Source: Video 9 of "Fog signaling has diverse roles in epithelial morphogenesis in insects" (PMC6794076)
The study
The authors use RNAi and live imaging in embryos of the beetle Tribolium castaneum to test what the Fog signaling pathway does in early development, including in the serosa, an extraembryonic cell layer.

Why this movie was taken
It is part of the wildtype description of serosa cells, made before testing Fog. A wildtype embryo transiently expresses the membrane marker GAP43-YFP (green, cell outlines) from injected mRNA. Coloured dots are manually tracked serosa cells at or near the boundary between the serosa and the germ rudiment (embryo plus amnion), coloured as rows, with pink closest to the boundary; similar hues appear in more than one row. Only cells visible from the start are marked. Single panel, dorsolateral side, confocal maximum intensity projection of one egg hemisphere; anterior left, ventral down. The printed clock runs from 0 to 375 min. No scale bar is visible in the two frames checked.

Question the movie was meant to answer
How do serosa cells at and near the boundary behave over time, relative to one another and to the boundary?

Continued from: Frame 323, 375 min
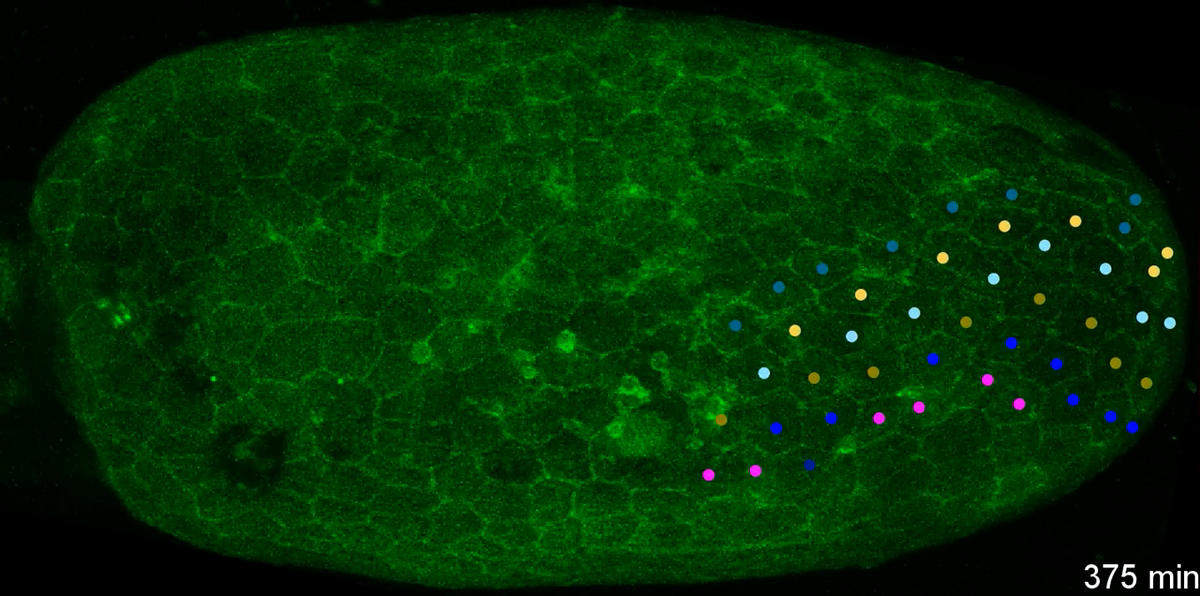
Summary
The early *Tribolium* embryo is a single epithelium around the yolk. It divides its work: the serosa spreads to cover the egg while the germ rudiment condenses and folds inward. At 0 min, small, similar cells cover the egg. By 50 min the posterior rudiment has flattened away from the shell as the serosa starts to widen. By 100 min anterior serosa cells are broader, and cells just behind the boundary are narrow and drawn out along it. From about 100 to 150 min the serosa sweeps over the pole, dorsal side leading, behind a nearly straight rim that leaves view soon after 135 min. The anteriormost tracked row keeps all eight cells and is over 2.5 times longer at 220 min than at 0, so cell spreading without visible division supplies most of the new area. From about 175 to 235 min the sheet swings ventrally and back with little net gain, then retreats dorsally (to 270) and swirls posteriorly (to about 370) before nearly resting. The gap at the posterior pole, about 7% of egg length at 130 min, refills by about 290. Serosal pushing and rudiment pulling cannot be separated. Window closure is never seen here; in a sibling ventrolateral wildtype movie the window is nearly or fully sealed by 260 min.

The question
The movie answers this partly. Serosa cells away from the boundary spread apart and travel together. Their rows bend and zigzag but largely keep their order (0, 100, 220, 320 and 375 min), arguing against widespread mixing. Near the boundary, pink cells separate and second-row cells move level with them or between them (100, 130 and 135 min), and gaps open in the third row as cells of adjacent rows meet. This suggests that neighbour exchange near the boundary adds cells to the rim while it widens. All eight pink cells stay at the front until their marks are lost. Dorsal boundary cells move about three and a half times as far as ventral ones between 100 and 130 min, tilting the boundary. The evidence for rim entry rests on few cells and one embryo, and whether cells leave the rim during closure cannot be judged here; other work reports that they do (PMC7645651).

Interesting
1. The serosa swings ventrally and back by up to two-thirds of a cell spacing, most clearly at 175–235 min, with smaller jerks at 85–105 min. Pulsatile yolk and germband movements are known at slightly later stages (PMC6047830) and may drive it; elastic recoil or rolling inside the eggshell are alternatives. I am confident of the motion but not its cause or rhythm, since images come every five minutes. Faster imaging of serosa, yolk and eggshell marks together, then cutting the serosa by laser, would help separate these.

2. The posterior tissue pulls away from the shell as the rudiment folds, then refills the space between about 130 and 290 min, while the tracked cells begin to drift posteriorly. The gap's course is clear; that refilling carries the sheet is a guess. Imaging yolk volume and serosa together, with the timing of window closure, would test it.

3. Cells just behind the boundary elongate along it at about 100 min, while serosa cells ahead broaden, and the rim is a nearly straight line by 130 min. Tension along the boundary or condensation of the rudiment could cause this, and might favour exchange near the rim. The shapes are clear; the mechanism is a guess. Imaging myosin live and comparing recoil after cuts along and across the boundary would test it.

4. Ragged membrane appears mid-flank by about 290 min and ring-like bodies by about 310, and they move independently of serosa cells. They may be yolk or embryonic membranes, or dying cells. I am moderately confident that they lie deeper. Optical sections, with nuclear and cell-death markers, would identify them.

